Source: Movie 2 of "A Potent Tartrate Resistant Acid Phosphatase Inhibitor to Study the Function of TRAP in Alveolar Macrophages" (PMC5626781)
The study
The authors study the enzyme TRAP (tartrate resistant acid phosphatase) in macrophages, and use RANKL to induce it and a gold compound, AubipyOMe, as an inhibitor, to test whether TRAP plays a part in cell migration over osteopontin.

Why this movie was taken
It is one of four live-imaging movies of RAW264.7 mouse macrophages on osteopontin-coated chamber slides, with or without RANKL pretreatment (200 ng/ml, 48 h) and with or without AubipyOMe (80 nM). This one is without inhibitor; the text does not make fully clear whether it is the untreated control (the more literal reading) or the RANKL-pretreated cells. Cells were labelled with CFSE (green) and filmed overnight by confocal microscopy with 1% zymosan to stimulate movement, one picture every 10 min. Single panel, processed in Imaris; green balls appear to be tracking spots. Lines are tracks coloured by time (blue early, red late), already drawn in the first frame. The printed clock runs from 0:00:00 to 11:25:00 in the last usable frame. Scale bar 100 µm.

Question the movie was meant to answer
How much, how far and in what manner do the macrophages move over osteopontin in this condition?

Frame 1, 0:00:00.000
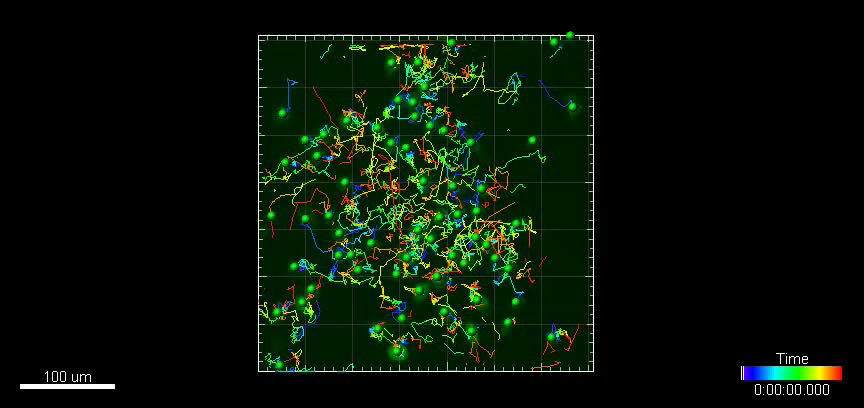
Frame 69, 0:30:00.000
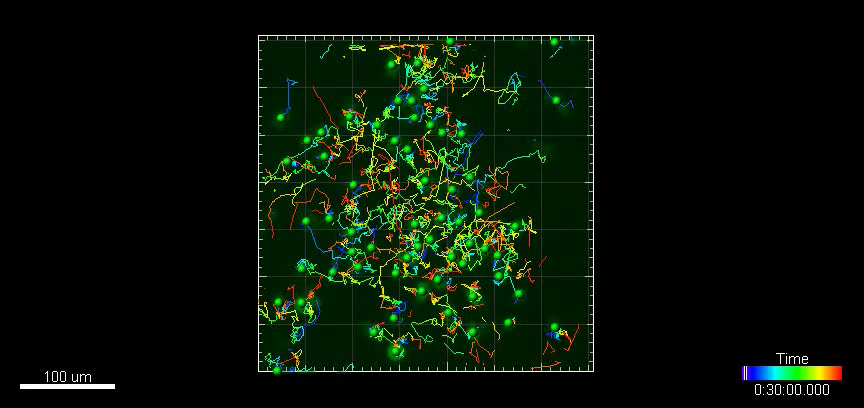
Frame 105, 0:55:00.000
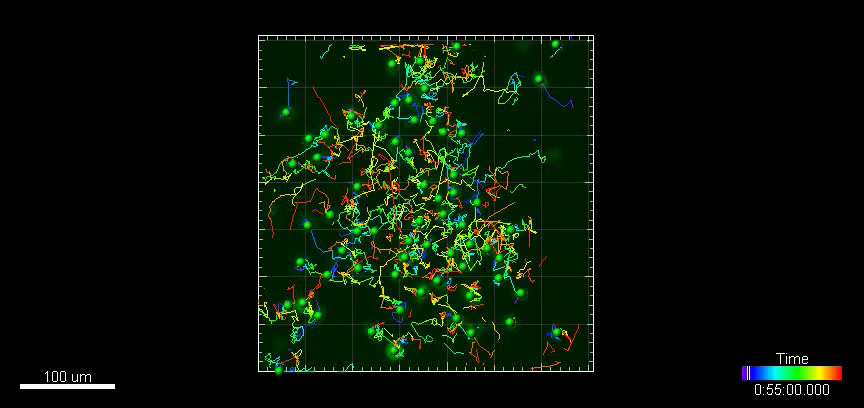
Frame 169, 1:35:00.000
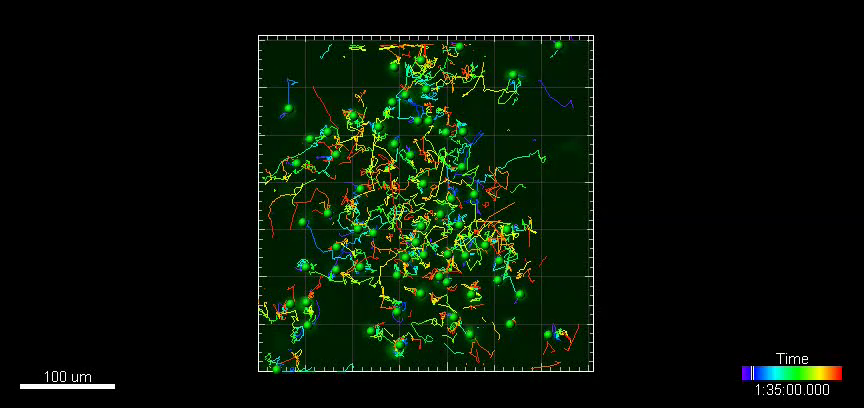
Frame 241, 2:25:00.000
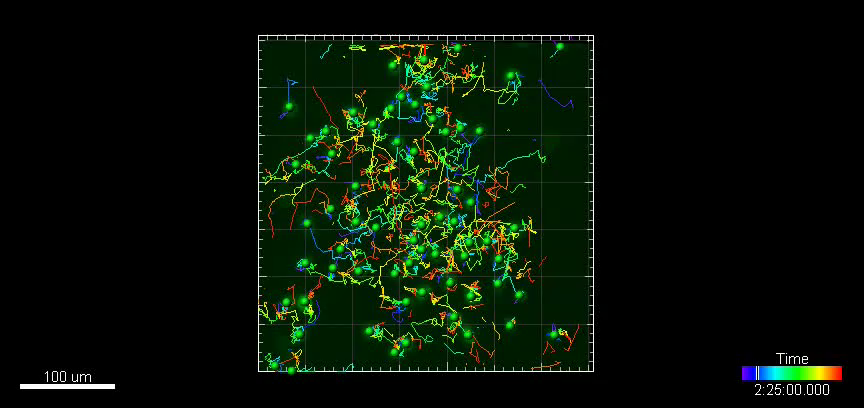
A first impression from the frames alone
Macrophage crawling slows for several hours, then revives to about twice its lowest pace. Seen: the typical pace recorded in the notes falls from about 0.19 µm/min in the first hour to 0.12-0.14 between about 2:30 and 5:00. It recovers by 5:45 and reaches about 0.22-0.25 after nine hours. Spots followed through both periods and the sparse cells mostly show the rise. Established: zymosan is taken up by macrophages, and TLR ligands raise Src-dependent motility in RAW264.7 cells. Inference: early handling and phagocytosis could hold the cells back, followed by a delayed motility programme or slow TRAP-dependent change of the osteopontin coat. The background predicts an average level of motility, not a time course. The main doubt is that fading CFSE or later crowding could add spot jitter and swapped links, which would mimic a rise.

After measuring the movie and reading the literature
Macrophages slow, then speed up again overnight
In an overnight film of RANKL-treated mouse macrophages, crawling slowed over the first hours and later recovered to about one and a half times its lowest level, and similar slowing was seen in all four wells and a similar late recovery in the three filmed long enough to test it.

Macrophages meeting zymosan must eat and crawl with the same cytoskeleton. The first reader saw crawling in this film fade and then revive to twice its lowest pace. The experiments that would explain this (no zymosan, Src block, replicate wells) do not exist here, so the cause is untested. What can be tested is whether the pattern is real and whether it belongs to this well.

I recovered the clock, detected the spots and linked them in all four films. The typical 5-min move falls from 0.77 to 0.57 µm by the fourth hour and reaches 1.06 µm at the end. Longer lags are safer against wobble in the spot centre. Over 60 min the late value is 1.45 times the trough (CI 1.17-1.79), and an MSD slope that cancels fixed jitter rises 1.58 times. Injected jitter that mimics the short-lag rise hardly moves the 60-min value. Within tracks, 14 of 18 are faster late than in the trough, and 29 of 43 slow down from the first hour. So "twice" belongs to the shortest lag; about one and a half is fairer.

Several results weaken it. Only 18 of 162 tracks span the two windows. The middle window is not significant within tracks (19 of 32, p=0.11), and by then cells are only back to their first-hour pace. Isolated cells gain 1.22 times at 60 min. The 60-min curve dips again in hour 8. Late tracks break more often.

The other films decide most of the biology. The supplement identifies this film as the RANKL well. Slowing occurs in the other three too: 21 of 29, 24 of 36 and 22 of 26 tracks. Late recovery occurs in both other films that last long enough, 21 of 32 and 21 of 28 tracks, by the same amount within tracks. Movie 1, the untreated control, ends at 9:10 and has not recovered by 8.2 h (16 of 29). Recovery in both inhibitor wells argues against TRAP acting on osteopontin. A delayed TLR-Src programme is known in this line but is only one candidate beside handling and chamber settling.

Pooled data hinted that RANKL cells recover earlier. The paired comparison does not support that (p=0.28 against Movie 1), so I keep it at 0.12.

The paper shows track overlays in Fig. 7c without a time course. The nearest paper I opened reports early slowing over one hour with Candida; the later recovery is what remains, and my searches did not find it in print. This is an ordinary shared time course, useful mainly as a warning that averages over such films mix several phases.

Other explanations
1. Jitter or fading dye as sole cause, 10%. For: bigger rise at 5 than 60 min, negative late covariance, more fragments. Against: steady halo, injected jitter fails at 60 min, MSD slope 1.58x. It probably inflates the short-lag figure.
2. Link swaps or survivor selection as sole cause, 15%. For: busiest field, 18 of 162 tracks used at 60 min, isolated 60-min rise small. Against: same shape at three gates, density nearly constant, same pattern in two sparser movies.
The next three are causes inside the shared-time-course reading and overlap.
3. Chamber settling or handling, 35%. For: all four wells dip. Against: no direct evidence; late recovery needs a second step.
4. Zymosan uptake, then delayed TLR/iNOS/Src motility, 30%. For: programme established in RAW264.7 with other TLR ligands. Against: Movie 1, also with zymosan, has not recovered by 8.2 h (16 of 29).
5. TRAP-dependent change of the osteopontin coat, 5%. Against: both inhibitor wells recover as much within tracks. Waning inhibitor is not excluded.

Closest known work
Nearest: PMC5715939 (opened in passages): J774.1 macrophages with Candida move most early and slow over a 1-h experiment. Same: early slowing with fungal targets. Different: no later hours, no RANKL or osteopontin. Left as new: slowing over hours and a late recovery.
PMC4980824 (opened in passages): review, TLR ligands induce Src over time via iNOS and raise RAW264.7 motility. Same cell line; no hourly crawling speed or dip in the passages read.
PMC3653827 (opened in passages): bone marrow macrophages filmed every 10 min for 17 h, and MMP10 early after LPS; average speeds only in the passages read.
PMC11687909 (opened in passages): macrophage motility for up to 3 h, from 48 h after stimulation; misses this window.
PMC6527387 (abstract only): quercetin lowers LPS-induced RAW264.7 migration.

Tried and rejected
RANKL-specific timing: pooled data suggested it, within-track comparison did not. Dye fading. Common drift, removed with no change of result. Duplicated or interpolated 10-min frames: lag-1 step correlation 0.37 v 0.39 at even and odd steps, 6% of successive steps identical. Counting drawn-track pixels by time colour was rejected as a measure: uneven colour bins, overlapping lines, green spots in the 8-h bin. Re-detection independent of the authors' Imaris spots was not possible without raw images.

